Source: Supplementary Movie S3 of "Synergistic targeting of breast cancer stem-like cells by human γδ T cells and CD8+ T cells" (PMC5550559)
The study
The authors sorted cancer stem-like (CSC-like, CD44hi CD24lo) cells from ras-transformed human mammary epithelial (HMLER) cells and test how human γδ T cells and antigen-specific CD8+ T cells interact with them.

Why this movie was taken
It is one of three matched films differing in target-cell treatment (untreated, IFN-γ, or γδ T-cell conditioned medium). Here the adherent CSC-like target cells, transduced to express influenza matrix protein FluM1, were kept for 24 h in conditioned medium from activated Vγ9/Vδ2 T cells. FluM1-specific CD8+ T cells loaded with the calcium dye Fura-2 were then added. Single panel: the grey image shows the cells, apparently in transmitted light; the colour overlay shows the Fura-2 340:380 nm ratio, which rises with intracellular calcium in the T cells (no colour key is given; presumably blue is low and red high). Cells were illuminated every 10 s; 150 frames, played at 12 images per second. No clock or scale bar.

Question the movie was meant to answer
How do calcium levels in the CD8+ T cells behave over time with these pretreated targets, and what becomes of the target cells?

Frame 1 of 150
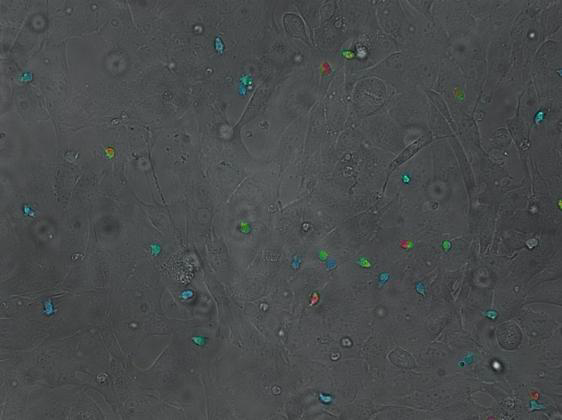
Influenza-specific CD8+ T cells are searching a layer of breast cancer stem-like cells that express their antigen, FluM1. In CD8+ T cells generally, a receptor that recognises peptide on MHC class I triggers PLCγ1 and IP3, which empties ER calcium stores and opens CRAC channels. The sustained calcium rise slows the T cell, stabilises the contact and supports release of perforin and granzymes. Activated γδ T cells secrete IFN-γ, which in many cells raises MHC class I and ICAM-1, so pretreated targets probably present FluM1 better. The film tests whether T cells then signal strongly, and whether the targets die.

The population is already mixed: of about thirty small, scattered T cells, most have a low Fura-2 ratio, presumably resting calcium, while roughly a third are intermediate or high. The raised cells probably met antigen before filming began, although a single frame cannot separate sustained signalling from a brief spike, and ratios split within a cell may partly reflect movement between the two exposures. Several T cells are elongated or tapered, as crawling cells are. The targets remain mostly flat and spread, with long thin processes, so the layer is largely intact. One coarsely granular, compact cell beside a low-calcium T cell may already be stressed, from an unknown cause.

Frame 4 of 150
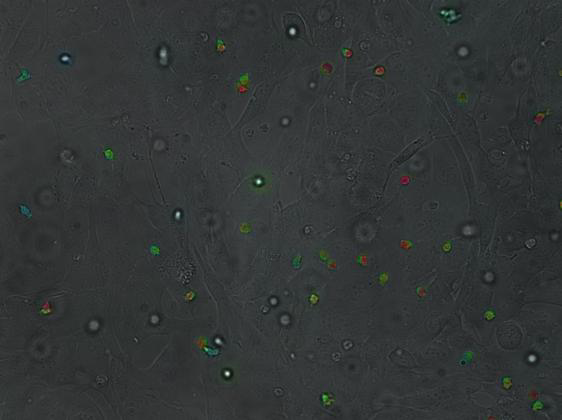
Within about 30 s, if each frame is one 10 s exposure, most low-calcium CD8+ T cells have begun to flux. Of the seventeen that started low, about thirteen are raised, climbing stepwise through intermediate, as in the cell beside the granular target and the pair near mid-field, while most move less than half a cell width and some tapered ones round up. This fits IP3-driven store release followed by CRAC entry and an early stop signal, though nothing here shows that FluM1 peptide is the trigger.

These cells were already settled and in focus at the start, so landing cannot explain why they rise together. A shared stimulus is likelier, perhaps fluid or medium disturbed as more T cells are added, since out-of-focus cells are still drifting down. A purely optical shift is unlikely, because a few cells stay low and two initially high cells fall to intermediate. Those declines suggest that some early signals were peaks relaxing toward a plateau. The target layer remains spread and intact, as expected if killing lags calcium signalling.

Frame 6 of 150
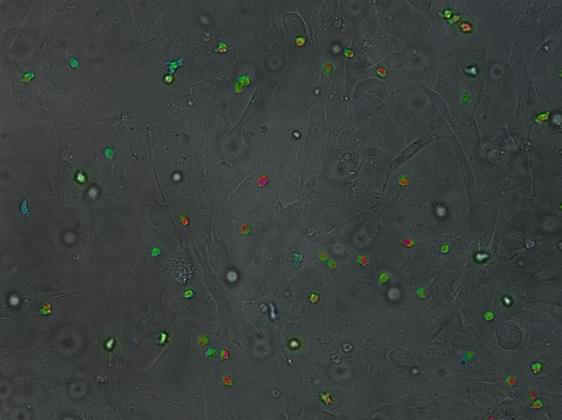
Newly landed CD8+ T cells are starting calcium signals while a number of earlier responders come down from their peak, so the first wave is no longer in step. Above the granular target, one T cell settles at a low ratio and reads high a frame later, about 10 s on. Another near mid-field is already high when it comes into focus and climbs further, and the clump at the upper edge also rises. Nearly all newcomers at this stage are raised, which would fit either a landing signal or the shared disturbance that probably raised the cells already settled; arrival and that disturbance coincide, so these frames cannot separate them. Ratios are also unreliable while cells are still out of focus.

Several earlier high cells fall to intermediate without leaving their sites, probably as store release wanes and pumps clear calcium, with CRAC entry perhaps holding a plateau. A few cells remain low. Such fast onsets could reflect FluM1 recognition, but need not, and this film has no antigen-free control. The targets, including the granular cell, show no visible new damage.

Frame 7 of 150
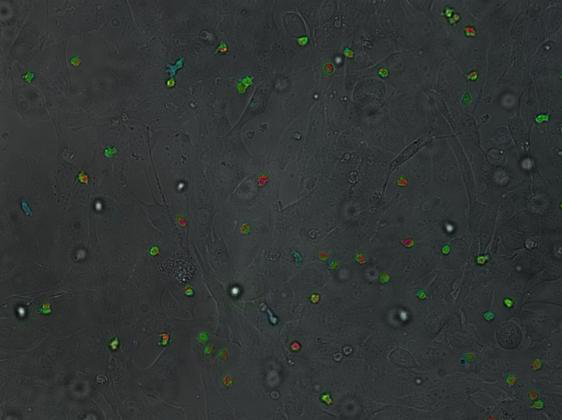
CD8+ T cells keep joining the layer, and most switch on calcium as they settle, but to different levels. Several cells that were out of focus a frame ago now read intermediate. One below mid-field reads high across its whole body, and one at the lower left is mixed. More are still descending, so the responding population should keep growing.

Settled cells do not share one course. A low cell at the upper left rises, one at the lower right climbs from intermediate, and its neighbour near the large round target drops toward low. Two near the upper edge fall from their peaks, while two near mid-field stay high. This probably reflects differing antigen dose, contact quality and balance between CRAC entry and pump clearance.

The cells that stay low are mostly elongated or branched, including a newly focused one with a trailing tail. That fits still-polarised cells without a strong stop signal, though shape alone cannot prove they lack antigen contact. The targets show no new damage.

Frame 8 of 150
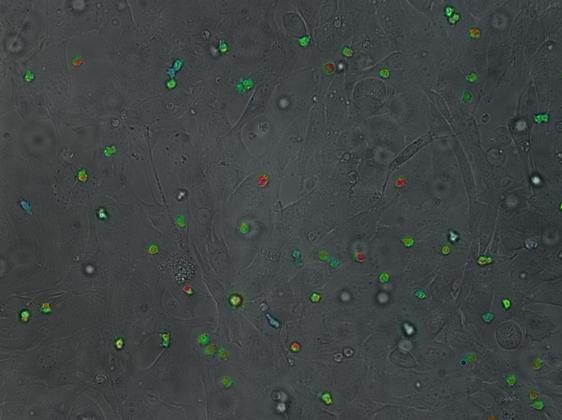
The CD8+ T cells already on the layer are sorting into brief and prolonged calcium responses. Four or more cells drop from high or mixed ratios toward intermediate within about 10 s, including the one below mid-field that read high across its body and another above and to the right of the granular target. A clump in the upper field slips from intermediate toward low. Such quick falls without displacement fit pumps clearing calcium as store release ends.

Other cells move the opposite way: the T cell just below the granular target climbs to high, as do one under the dark spindle-shaped target and one near mid-field, while a cell higher up stays high. These may have stronger FluM1 contacts that keep CRAC channels open, or may be oscillating; one interval cannot tell.

New arrivals still settle, one already reading intermediate to high. The elongated cells with trailing tails remain low, and the targets, including the granular one, show no new damage.

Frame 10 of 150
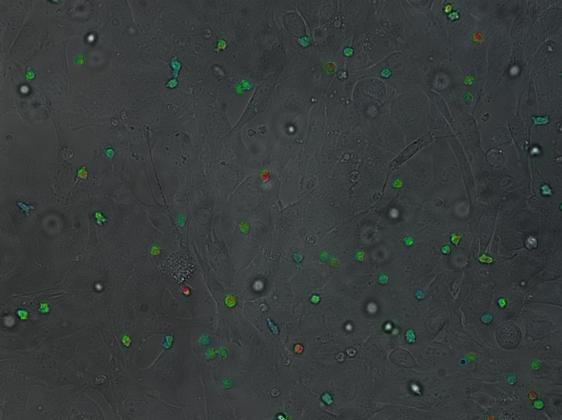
Most CD8+ T cells are now coming off their first calcium peak, while a small group holds a high ratio. Over about 20 s the cell under the spindle-shaped target drops from high through mixed to intermediate, as does one near mid-field, so these two, which I had suggested might have stronger contacts, gave brief peaks. Many intermediate cells slide toward low without leaving their sites, probably as pumps outpace waning store release and CRAC entry.

Recent arrivals compress the same sequence: two cells that had just settled below the granular target read high one frame later, then fall. Peaks this short may be landing or adhesion signals, or focus-related ratio errors, rather than full FluM1 recognition, which usually sustains calcium for minutes. The cell touching the granular target and another near mid-field stay high, making them better candidates for sustained signalling and arguing against a uniform optical drift.

Two other newcomers settle at low ratios. The targets show no new damage.

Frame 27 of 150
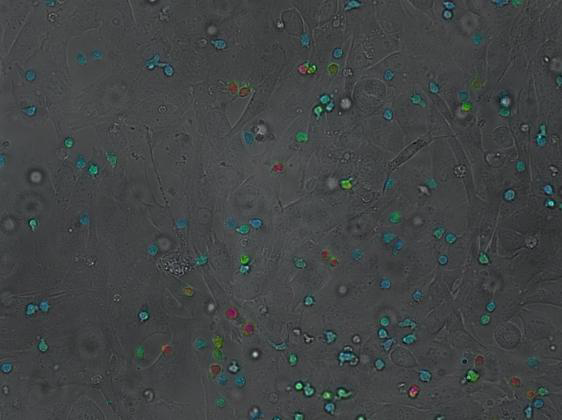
Across this interval of nearly three minutes, most CD8+ T cells return to a low Fura-2 ratio, about four in five by the end, while a minority start a second, longer rise. Two neighbours below and to the right of the granular target show it best: both cool, then jump to very high within about 20 s and stay there for the last minute. A mid-field pair and another in the upper left also rise late and hold while barely moving. Only about a fifth of newcomers in the middle two minutes peak on arrival, so landing was not the cause of the first wave.

This delayed phase looks more like FluM1 recognition. Finding FluM1–MHC class I probably takes a minute or more of scanning, after which CRAC entry outpaces the pumps. Its start differs between cells, which argues against an optical cause.

The granular target is now visibly failing: its tapered outline draws in to a rounded, bubbled oval with a halo, and its lower edge pulls about half a T-cell width away from the T cell there, which has eased to a raised plateau. It was granular before filming, so this T cell may not be the cause. The other targets remain spread.

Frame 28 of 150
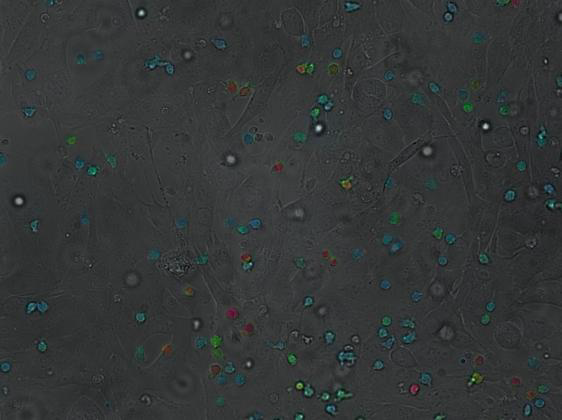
More CD8+ T cells are entering the delayed calcium phase one at a time, while those already in it hold their level. To the right of the granular target, the upper cell of a touching pair jumps from intermediate to high within about 10 s, yet the partner pressed against it stays low. A shared optical shift or a diffusing signal should have raised both, so a trigger at that cell's own contact, probably FluM1–MHC class I, fits better, with store release giving the steep rise. A cell higher up near mid-field is climbing too, with its ratio still uneven across the body, and one at the upper right edge turns high.

The very high neighbours below the granular target and the mid-field pair stay raised without moving, consistent with continued CRAC entry. One upper-field cell slips from very high to mixed, so not every late rise persists. Most T cells remain low, and the targets show no new damage.

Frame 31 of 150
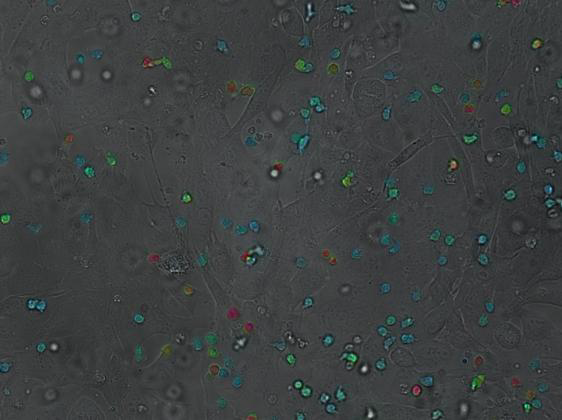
CD8+ T cells are still triggering one contact at a time. On one flank of the granular target, a low T cell edges up and then turns high within the last 10 s, while the T cell on the opposite flank stays low. ATP or other factors leaking from a damaged target should reach both, so local receptor triggering, probably by FluM1–MHC class I, fits better. The target was already rounded and bubbled before this flank cell responded, so the new signal follows that damage and cannot have started it.

In the upper left, a chain of touching T cells stays low until the last 10 s, when one end turns high and the other intermediate. They may share a target or activate each other; their joint onset cannot distinguish these.

The very high neighbours and the mid-field pair hold their plateau, consistent with continued CRAC entry. A tailed cell below the granular target and a cell in the upper-field pair slip to intermediate, so some late rises are also transient. Newcomers keep landing, one reading mixed to high on first focus.

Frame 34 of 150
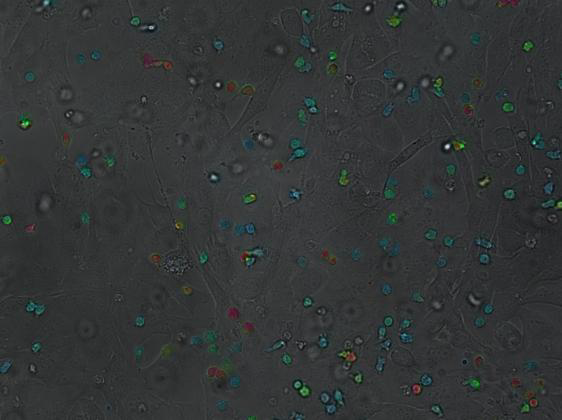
Newly settled CD8+ T cells continue to differ, as expected if landing alone is not what raises calcium. Two neighbours settle near mid-field about the same time: one reaches an intermediate ratio and climbs a little further, while the other spreads irregular projections but stays low. Local antigen or T-cell readiness probably decides which responds.

Settled cells continue to trigger individually. A low cell near the left edge turns high within about 20 s, and another just above the granular target does so within about 10 s. In the upper-left chain, the intermediate end also becomes high and both ends hold, fitting continued CRAC entry, whether from a shared target or mutual activation.

Other signals are brief: a cell to the right of the spindle-shaped target falls from high to low in 30 s, and a newcomer at the upper edge peaks, then declines. The T cell beside the granular target also eases slightly. The long-lived high pairs persist, and the granular target stays rounded; the other targets show no new damage.

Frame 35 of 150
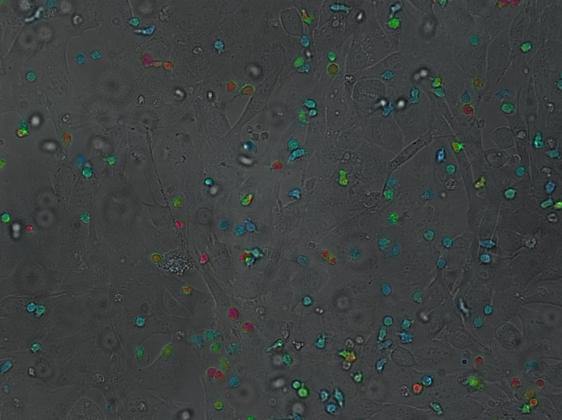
T cells around the granular target are now triggering as a cluster, each with its own timing. The T cell on the flank that had stayed low jumps to a very high ratio within about 10 s, without leaving its site. The cell just above the target steps from raised to very high, and the next one up moves from low to intermediate. Jumps this steep fit IP3-driven store release, probably after FluM1–MHC class I contact. The earlier responder on the opposite flank instead eases further, probably because its pumps now outpace CRAC entry.

This clustering partly weakens my argument from frame 31 against a signal leaking from that target, although the simultaneous fall on one flank still favours local contacts.

Elsewhere, one T cell near the upper edge rises from low to mixed, while one at the left edge drops from high to intermediate. A newcomer near the spindle-shaped target comes into focus at a low ratio. The granular target shows no new damage.

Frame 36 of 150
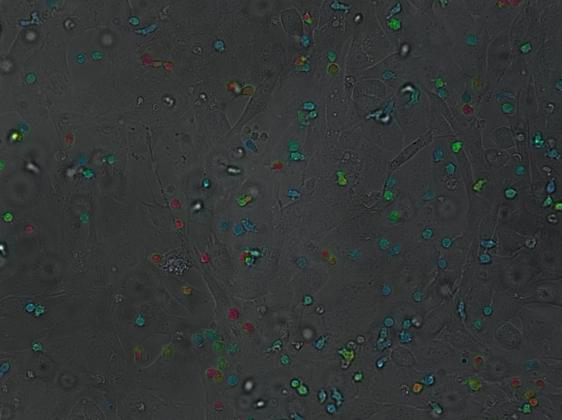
CD8+ T cells around the granular target are now nearly all at high calcium. The second cell above it, intermediate a frame ago, completes its rise within about 10 s, and the flank cell that had been easing climbs back to a mostly high ratio. That rebound corrects my last note: its fall was probably a trough in a fluctuating signal, with renewed store release or CRAC entry, so it no longer argues well for local contacts. Antigen contact, signals passed between T cells or something released locally could each explain the cluster.

Distant T cells also step up: one near the lower edge goes from intermediate to high, and one left of the lower cluster and another in the upper field become mixed to high. A shared local source cannot explain these. Meanwhile a mid-field cell falls from mixed to intermediate, and many neighbours stay low, so the rise is not field-wide.

The upper-left chain and the very high neighbours hold their plateau. The targets show no clear new damage.

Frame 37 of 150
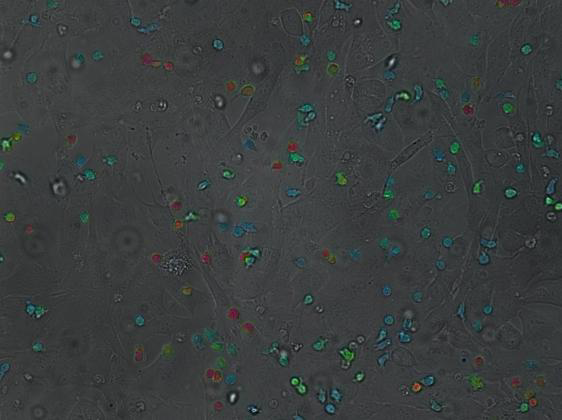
One mid-field CD8+ T cell goes from low to a high ratio within about 10 s, while the T cell touching it from below stays low. As with the split pair in frame 28, this fits a trigger at one cell's own contact, probably FluM1–MHC class I followed by store release, and argues against a signal shared between neighbours. A high cell already sits close by, so local influence is not excluded.

Around the granular target, the T cells largely hold their raised calcium, consistent with CRAC entry, although one above it eases slightly. A newcomer settling beside that cell reads only low to intermediate, so being near the cluster does not immediately bring a full response.

Elsewhere, a left-edge cell climbs a little, while several intermediate cells in the right half slip lower, probably as pumps clear calcium from incomplete responses. The upper-left chain and very high neighbours persist. The targets show no clear new damage.

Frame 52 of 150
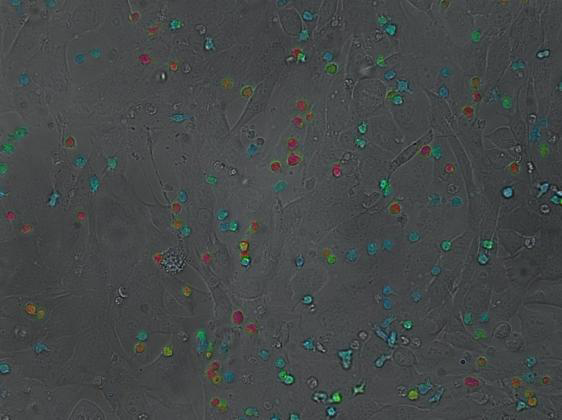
CD8+ T cells are accumulating in the sustained calcium state, because new triggers now outnumber recoveries. Around the spindle-shaped target, one T cell below it and another to its right turn high within about 20 s. A third is high at the target's tip by about 50 s, and one farther right follows by 80 s. All four then hold with little movement for a minute or more, as expected if FluM1–MHC class I contacts stop the cells and keep CRAC channels open. The low T cell beside the tip responder never follows, favouring local triggering.

Mid-field, the low partner from my last note turns high within 20 s, so that pair no longer argues against signal sharing. More responders join above it, possibly on one shared target.

Fewer cells are still drifting down, so these rises increasingly come from settled cells. Many T cells nevertheless remain low. The granular target, with high T cells on both flanks, shrinks by about a quarter into a dense, bubbled ball, as a dying cell does when actomyosin contracts; since it was damaged from the start, the T cells may only be finishing it. The spindle-shaped target shows no clear damage despite sustained signalling beside it.

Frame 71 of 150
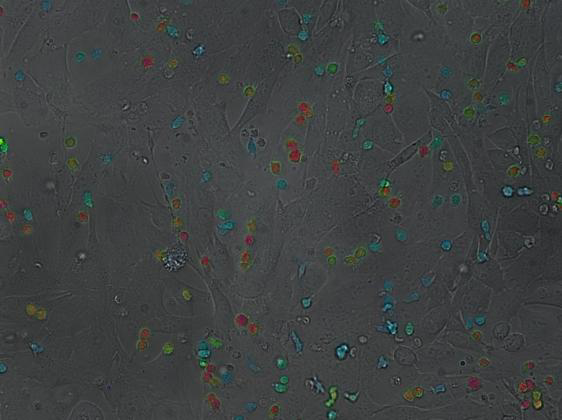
CD8+ T cells keep joining the sustained calcium state, in places by moving up to a neighbour that is already signalling. Below and left of the spindle-shaped target, a row of low cells lies beside a raised pair. The nearest turns high in place within about 30 s; the next creeps up to it over two minutes, then rises within about 30 s as they meet. A third follows but stays low. This order suggests successive arrival at one FluM1-presenting target, although T-cell contact could contribute.

The stack to the right of the granular target becomes uniformly high, then its lowest cell eases to intermediate. Several others also relax without leaving, including one left of the granular target and one to the spindle's right, probably as pumps and CRAC entry settle at a lower balance. The very high neighbours hold for over six minutes in all, consistent with continuing CRAC entry.

Elongated low cells keep crawling, still apparently unstopped. Neither the spindle-shaped nor the granular target shows clear new damage after three more minutes.

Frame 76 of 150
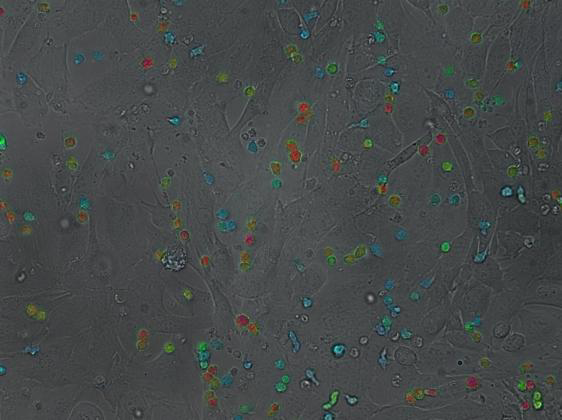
A T cell at the tip of the spindle-shaped target now joins its signalling neighbour: still low at 20 s, it reads very high by 30 s and then holds in place. It appears to be the low neighbour I used in frame 52 to argue for local triggering. Its response minutes later weakens that argument, since slow antigen scanning or help from the neighbour could both explain the delay.

Below and to the right, an isolated T cell beside a thin target process rises within the same 10 s, but only to an intermediate level. No T cell touches it, so a partial response does not need contact between T cells. After only 20 s it may be a weak, brief store release rather than a plateau. A nearby low pair stays low, arguing against a field-wide rise.

Several established responders, including one below the spindle, ease without leaving, while the very high neighbours persist. A low cell at the right keeps reshaping, apparently still unstopped. The spindle-shaped target shows no clear damage and the granular one stays a dense ball.

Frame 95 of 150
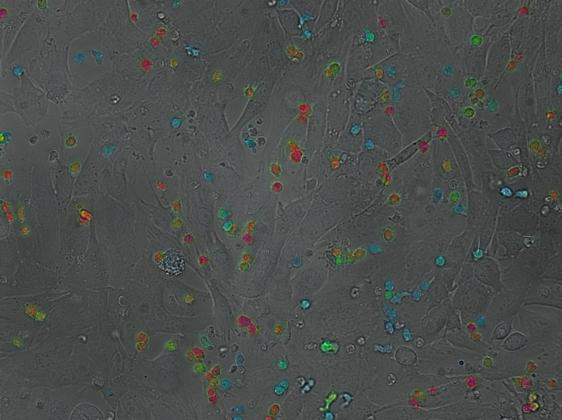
A previously intact target is now being damaged: right of centre, beneath a cluster of raised T cells, a smooth, spread cell turns granular and bubbled at its edge. The change starts about two minutes into the interval and spreads over the next minute, while the T cells shift only about half a cell width. This fits membrane blebbing after perforin lets granzymes in and caspases cut the cytoskeleton, although no death marker confirms it. A large rounded target in the upper right also shrinks and roughens beside raised T cells. In the upper left a third target's rim turns granular with only low-calcium T cells near, so spontaneous death is possible too.

The T cells at the first event read mostly intermediate beforehand, but at least one site there had been raised for about eleven minutes, at first high. Killing probably needs sustained rather than maximal calcium. The long-lived very high neighbours show no comparable damage beneath them.

Near mid-field, a low T cell touching a high one jumps to very high and holds, whereas a newcomer farther down peaks and eases. The spindle-shaped target's body is unchanged, but its lower process vanishes within about 30 s as a T-cell stack closes on it, through retraction or T-cell advance.

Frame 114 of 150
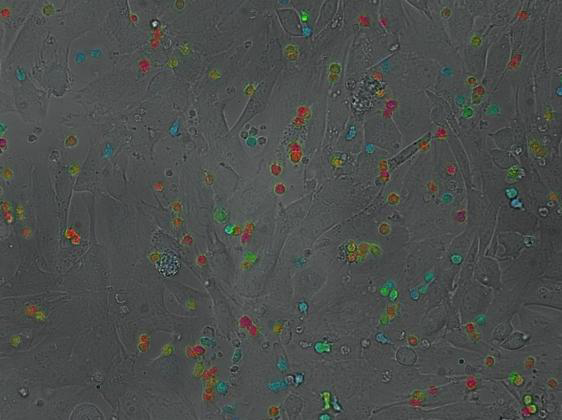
Target killing is spreading from isolated cells to several sites. The large upper-right target bubbles more coarsely over about two minutes and contracts into an irregular mass beside raised T cells, which makes death likely. The target damaged earlier, right of centre, pulls into a smaller granular body and gathers its T cells: the two on its near side are drawn about one and a half cell widths toward their neighbours. Just above the old granular target, a finely granular patch appears after about a minute and a half and persists, and bubbling is visible between two high-calcium T-cell stacks near mid-field from about a minute in. The upper-left target also bubbles more at its rim, though the T cells near it stay low. Blebbing then contraction fits granzyme-activated caspases cutting the cytoskeleton and driving actomyosin contraction, although other causes of death remain possible.

T cells at the raised sites stay attached with intermediate or high calcium, so killing does not promptly end signalling. Meanwhile, two low cells right of the spindle-shaped target turn high about 40 s apart, each within 20–30 s, and a nearby one stays low. The spindle's body shows no clear damage, so prolonged signalling nearby does not predict prompt death.

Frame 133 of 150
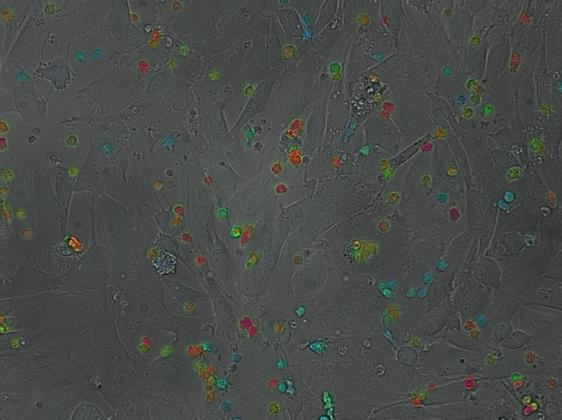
Several more targets are now collapsing, and their contraction appears to move the T cells attached to them. Left of the old granular target, a spread cell beneath a high-calcium T-cell pair pulls in and by about two minutes is a compact, textured body under the pair. The bubbling target between the two mid-field stacks shrinks to a granular mass, drawing the upper stack toward the lower. At the lower left, another raised pair shifts outward by more than two T-cell widths in about 90 s, probably pulled by a retracting target. Caspase-driven actomyosin contraction with loss of adhesions fits this, though no death marker confirms it.

The upper-left target, whose rim was already bubbling, also darkens and retracts, yet only low-calcium T cells lie nearby, one of them touching its rim. An earlier hit, an unseen partner or T-cell-independent death could explain it.

Many T cells, including a stack at the spindle, ease to intermediate without leaving; the very high neighbours persist. The spindle's body still looks intact.

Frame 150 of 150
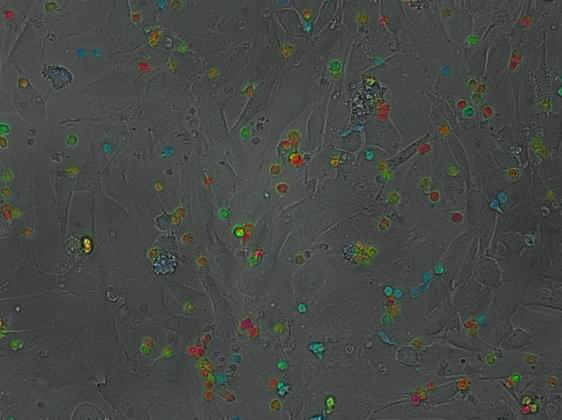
CD8+ T cells are still being recruited into signalling as targets die, so killing and new triggering overlap up to the end of the film. Below and right of the spindle, a low T cell turns high within about 40 s and stays high to the end. Lower down, another leaves its low companions, passes through intermediate as it reaches a raised stack and becomes high, while the companions stay low. That again suggests local antigen encounter, perhaps on a shared target.

The retracting upper-left target contracts into a compact granular body. The nearby low pair never responds; the T cell that had touched its rim at a low ratio turns raised only now, too late to explain the death. The collapsed target left of the old granular one loosens into a pale, bubbled mass as its T-cell pair falls to intermediate but remains attached. Near the right edge, another target becomes coarsely granular beside an intermediate T cell, probably an early killing event.

The very high neighbours persist and the spindle's body stays intact, so sustained calcium accompanies killing but does not guarantee it within 25 minutes. Without the matched films, this cannot be credited to γδ conditioning.

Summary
FluM1-specific CD8+ T cells settle onto FluM1-expressing target cells and report activation through Fura-2. Recognition of peptide–MHC class I is known to release ER calcium stores and open CRAC channels, supporting arrest and perforin/granzyme delivery. At 10 s per frame, most early T cells start at a low ratio, most rise together within 30–50 s, and most relax by 1.5–4 min. From about 3–4 min, individual cells begin a delayed, longer rise, often while stationary. The low share then falls steadily, from about 80% at 4 min to half at 12 min and under a fifth at the end. High cells peak at roughly a third near 17 min, after which more settle at an intermediate level; some stay very high.

One target, granular from the start, rounds up at 3–4 min and condenses into a dense ball by about 8 min. New damage to intact targets begins near 14–15 min as a spread target blebs beneath signalling T cells. By 19–25 min, several targets have become granular and contracted, fitting granzyme-driven apoptosis, though no death marker confirms it. Many others remain spread, including the spindle-shaped target, whose body persists though one process is lost.

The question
The movie answers both parts descriptively. CD8+ calcium rises early and transiently (frames 1–10), then asynchronously and persistently in a fraction that grows to the end (frames 20–150). Several targets in contact with raised T cells bleb and collapse, mainly in frames 88–150, minutes after signalling began. T-cell-independent death is not excluded: one target was failing before filming and another collapsed with only low-calcium T cells near it.

Set beside the matched films, the result resembles IFN-γ pretreatment more than no treatment. At about 16 min, roughly 35% of T cells are low here, 30% with IFN-γ and 60% untreated; high cells are about 31%, 41% and 13%. By eye, about seven targets here and at least six with IFN-γ end collapsed, against two or so clear cases untreated. This agrees with sensitisation by the conditioned medium, but it is one field per condition, with different T-cell arrival and a colour scale assumed equal.

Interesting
First, the early wave is probably not antigen recognition. About thirteen of seventeen low cells that had already settled rose together, whereas only about a fifth of those arriving at 2–3 min did, so landing is not the trigger. In the untreated film, settled cells stayed low for 90 s, then most rose within about half a minute as new cells drifted in. A disturbance when T cells are added is a likely guess; fluid shear can enhance human T-cell activation through Piezo1 (PMC8904069). Confidence is fairly high that it is a shared event, low on its cause. Adding medium without T cells, or using FluM1-negative targets, would test this.

Second, calcium level poorly predicts killing: the first intact target died under T cells mostly at intermediate ratio, at a site raised for over ten minutes, while T cells very high for about 20 min showed no comparable damage beneath them. In other tumour cells, only 40% of calcium-positive CTL contacts coincided with or were directly followed by a perforin event, and damage from several CTLs adds up (PMC8410835). Confidence is moderate, because contacts are not resolved. Imaging calcium with surface CD107a and a caspase reporter, at varied T-cell numbers per target, would help.

Third, T cells sometimes respond beside already signalling neighbours, and many stay attached while the collapsing target draws them together. Shared antigen, T-cell cooperation or slow detachment could explain this. Confidence is low to moderate. Mixing in T cells of another specificity would test bystander signalling; blocking caspases would test whether target death drives release.

